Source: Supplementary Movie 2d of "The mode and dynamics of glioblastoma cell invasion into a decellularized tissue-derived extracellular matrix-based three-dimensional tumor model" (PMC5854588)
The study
The authors build a 3D hydrogel from decellularized brain tissue of glioblastoma patients (pdECM, mixed 10:1 by volume with collagen), embed patient-derived glioblastoma cells grown as tumorspheres in it, and study how cells leave the spheres and invade the matrix.

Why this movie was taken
It is one of a set of six short movies (2a-2f) following individual invading cells in pdECM hydrogel, used to compare migration between cells classed by shape (rounded or elongated). No inhibitor is mentioned for this set. The image is a single greyscale panel that looks like transmitted light; no fluorescent marker is stated. Live imaging was done on an inverted confocal microscope during a 72 h invasion assay. There are 8 frames; the frame interval is not given and no clock is printed. The white bar in the frame is unlabelled; it is probably 100 µm, as in the related figure, but this is not certain.

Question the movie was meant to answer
How do single invading cells behave in this matrix, in their shape, any protrusions and their path, over time?

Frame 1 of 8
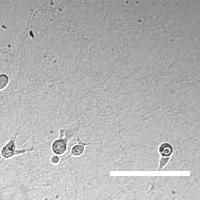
These are patient-derived glioblastoma cells that have probably left a tumorsphere outside this view and now sit singly in a hydrogel of decellularized patient brain matrix and collagen. To invade, such a cell generally extends an actin-driven protrusion, grips the matrix through integrins and other receptors, then uses actomyosin contraction to pull its body and nucleus, the bulkiest part, through the mesh. It may widen gaps with proteases or squeeze through by changing shape, so rounded and elongated cells may be moving differently. The movie tests how each cell's shape and protrusions relate to its path.

At this moment the cells combine compact bodies, roughly 15–20 µm across if the bar is 100 µm, with polarized extensions. The lower-left cell holds two processes at a wide angle, one slender and about a body length or more, so it has not committed to a single axis. The central pair extend short processes, mostly on the side away from the small sphere touching the larger cell; that sphere could be a bleb, a cell fragment or a small separate cell. The far-right cell has a round body and one broad, tapering process. One frame cannot tell leading protrusions from trailing tails. Faint lines beyond the lower-left cell's upper process may be matrix fibres under tension.

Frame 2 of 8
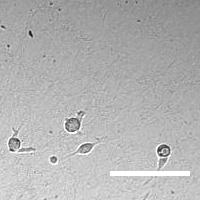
The central cells are turning their protrusions into movement, and they do it in two different shapes. The larger one, assuming it is the same cell, has carried its still-round body about 30 µm (if the bar is 100 µm) toward the side where it had extended processes, and again holds a short, broad-tipped process ahead. Those processes were therefore leading, probably gripping the matrix while actomyosin contraction brought the body forward. The small sphere stayed behind, so it was not an attached bleb, though it could be a shed fragment or a separate small cell.

Its neighbour has stretched into a spindle with a forked front and a long, thin rear process, advancing only about 10 µm; the rear is probably still adherent. The lower-left cell has rounded and shifted toward its now-forked upper process while keeping its side process, so it remains divided between two axes. The far-right cell barely moved despite its broad process, so having a protrusion is not enough for travel. The left-edge cell has left view.

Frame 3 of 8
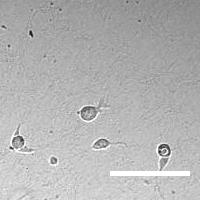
The spindle-shaped central cell has released its rear and moved ahead. Its long trailing process has collapsed into a short, blunt back, and the body has advanced about 20 µm (if the bar is 100 µm), roughly twice its previous step. This fits the idea that a still-adherent tail was holding it back, with actomyosin contraction probably helping to pull it free. Its front fork has given way to one thin process about a body length long, pointing along a slightly different line, so the cell seems to re-select its path by replacing protrusions.

The larger cell keeps a rounded body yet travels about 25 µm, again toward its protruding side. Its front now splays into several fine branches, perhaps testing different fibres, while a small knob at the rear may be a retraction remnant.

The lower-left cell moves only about 5 µm, still held between two processes, probably pulling against each other. The far-right cell stays put, its broad process unchanged.

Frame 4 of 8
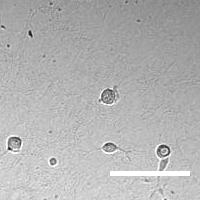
The larger central cell has cashed in its branched front: its body has moved about 33 µm (if the bar is 100 µm) along the branches' direction, and they have been replaced by a short, ruffled rim on the leading side. The front was probably drawn in or overrun as actomyosin contraction brought the rounded body forward. The rear knob travelled with it, so it is attached.

The spindle cell advances only about 12 µm along the new line its thin process marked. That process now forks, and a fine rear strand has reappeared, perhaps a fresh adhesion slowing it again.

The lower-left cell has withdrawn both processes and rounded up, shifting only a few micrometres. Its stalemate probably ended in lost grip rather than a chosen direction; pre-division rounding is possible but unsupported.

The far-right body stays put. Beyond the bar, where fainter strands already lay in earlier frames, a clearer branched process is visible, and a dark point with a bright rim shows just below it at the edge of view. That point is probably the top of another cell, so the branches may be that cell's, probing ahead of its body, and need not belong to the far-right cell.

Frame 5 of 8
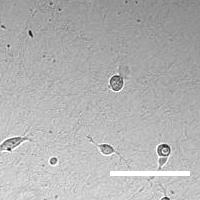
The spindle cell has lost its single front and become two-ended. It has put out a new, thicker process about 18 µm long (if the bar is 100 µm) on its former rear side, with a kinked, forked tip, while its old leading process has thinned. Its body has slipped back about 5 µm, so the two ends are probably pulling against each other; reversal is possible but not yet shown.

The larger cell keeps going with its body rounded, moving about 20 µm on a steeper course. A faint, broad veil and a thin process now lie ahead of it, so it turns without first stretching.

The lower-left cell has respread into a spindle with a forked end, which argues against pre-division rounding and suggests rounding let it reset its axis.

The far-right cell still stays put. The top of a separate cell now shows plainly at the bottom edge with a process reaching upward, so that cell probably made the branches seen there just before. Other strands beyond the bar still have no clear owner.

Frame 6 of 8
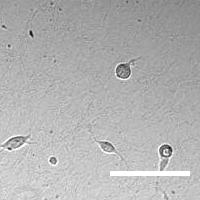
The larger cell holds its course while narrowing its front. Its body has moved about 16 µm (if the bar is 100 µm) into the place where the veil lay, on nearly the same heading as its previous step, and the veil has been replaced by one distinct process of similar length. This process points about 25° off the path, so a further turn is possible but has not been made. The body stays rounded and no trailing tail or rear knob shows, so weak rear grip may be what lets it keep moving. Its steps are getting shorter, about 33, 20 and 16 µm over the last three.

The spindle cell has not reversed. Its newer process ends in a tapered tip near the body, with a faint trace beyond it, so it has thinned or tilted out of focus and need not have shortened; the opposite process persists. The body has shifted only about 3 µm, with no net travel toward either end, consistent with opposing pulls that roughly balance.

The lower-left cell has advanced a few micrometres toward its forked end and now tapers at both ends, so respreading has restored polarity but little speed.

The far-right cell barely shifts. The long branch beyond the bar is no longer visible, while the bottom-edge cell's body has left view with its process still showing. The branch's owner remains unresolved.

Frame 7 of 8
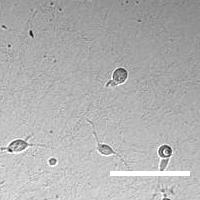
The larger cell has reversed its polarity without elongating. Its leading process is gone, and a stubby, lobed one about 12 µm long (if the bar is 100 µm) has appeared on nearly the opposite side. The still-round body has slipped about 7 µm that way, its first backward step, so a clear process does not guarantee continued advance. The old front probably lost its grip while a former rear adhesion or a new front took the load; a rear process under tension could look similar.

The spindle cell's kinked process is distinct again, about 35 µm long, following the course of the earlier faint trace, opposite a persisting beaded one. The body shifts only about 4 µm, mostly sideways, as if held between two anchors.

The lower-left cell has lengthened one fork branch to roughly 25–30 µm and now also shows a thick process at its opposite end, running out of view. Its body has shifted about 5 µm, mostly sideways, coming into line with the long branch without moving clearly toward either end. A long process therefore has not yet decided its direction.

The far-right cell stays put. The bottom-edge cell's body reappears with several short branches, strengthening its claim to some of the earlier ones.

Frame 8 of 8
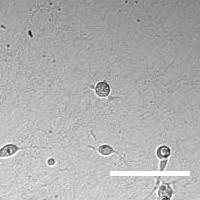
The larger cell has completed its reversal: its body has moved about 27 µm (if the bar is 100 µm) along the line of the stubby process, supporting that process as a new front rather than a stretched tail. The cell is now nearly spherical, with small knobs on two sides and a faint extension off its flank, at right angles to the path, so its polarity looks unsettled again. Its slow 7 µm step lies between two longer runs, so it probably slows while re-polarizing and then moves off.

The lower-left cell has moved at least 11 µm away from its long branch and partly out of view. The branch's tip stayed roughly where it was while the thinned shaft stretched to about 40 µm, so the branch now acts as a tail and the opposite end, with its thick process, leads.

The spindle cell has barely moved. A second process has appeared beside its kinked one, now visible only as a segment, through partial withdrawal or focus.

The far-right cell stays put. A long process continues its line beyond the bar, renewing its claim to some earlier branches, though it also runs close along the flank of the bottom-edge cell, whose body has come further into view.

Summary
Glioblastoma cells invade by extending protrusions, gripping matrix, contracting and releasing the rear; here, these cells differ in how well they coordinate those steps. Timing is by frame because the interval is unknown, and distances assume a 100 µm bar.

From frames 1–6 the larger central cell kept its body rounded and repeatedly replaced its front. Its run was nearly straight, ending about 124 µm away, but its steps shortened at the end (33, 20, then 16 µm). In frame 7 it repolarized and slipped back about 7 µm, and by frame 8 it had moved back another 27 µm, leaving about 90 µm net.

Its neighbour became a spindle in frame 2, freed its tail in frame 3, then grew opposing processes in frame 5 and stalled, ending about 35 µm from its start.

The lower-left cell was held between two processes, rounded up in frame 4, respread in frame 5, swung sideways in frame 7 and moved off away from its longest branch in frame 8, ending near its starting point and partly out of view. The far-right cell stayed put throughout. Adhesion and actomyosin tension probably explain these differences, but neither was imaged.

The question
The movie answers this partly. Single cells behave individually, and their shapes and protrusions change faster than any fixed label suggests. The most mobile cell had a rounded body but was not protrusion-free: in six of seven intervals its body next moved within about 30° of its main process. The exception was frame 6, when a clear process ahead was followed by reversal; the new process of frame 7 then pointed along the return path. The spindle cell moved when its rear let go (frames 2–3) and stalled with processes at both ends (frames 5–8). The lower-left cell finally left in the direction opposite its longest process, and the far-right cell shows that a process alone does not produce travel. Process length was therefore a poor guide to direction. Paths were uneven, with turns and reversals. A rounded cell in another movie of the set also moves with short, one-sided processes and changes direction, so this behaviour is not unique to one cell. With few cells, eight frames, no known interval and one focal plane, the movie cannot give speeds, compare shape classes reliably or identify the molecular mechanism.

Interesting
Opposing processes accompanied stalling in the spindle and lower-left cells, perhaps through balanced traction. I am moderately confident of the association, not the cause. In other work, dendritic cells at a four-way channel junction retracted all but one protrusion before advancing, and became entangled when retraction failed (PMC7265309); these glioblastoma cells may resolve competing processes less promptly. Cutting one process with a laser while tracking nearby matrix displacement would test balanced traction: the body should recoil toward the remaining process.

The larger cell reversed after a straight run that was already slowing. It may have met a matrix barrier, or its polarity may have switched internally. U87 glioma cells confined to narrow adhesive lines move back and forth, and myosin II inhibition reduces this (PMC3972233), so glioma cells can reverse without any obstacle ahead, though that is a different setting. The reversal here is clear; its cause is a guess. Imaging collagen by reflection or second-harmonic signal alongside an actin reporter, at shorter intervals, would separate these.

The stationary far-right cell holds a ring-like internal structure in every frame. It could be a large vacuole, an engulfed cell or refraction from a rounded body, and might mark a stressed cell. I have low confidence in its identity. Three-dimensional imaging with membrane, nuclear, lysosomal and viability dyes would identify it, and more cells would show whether it predicts immobility.

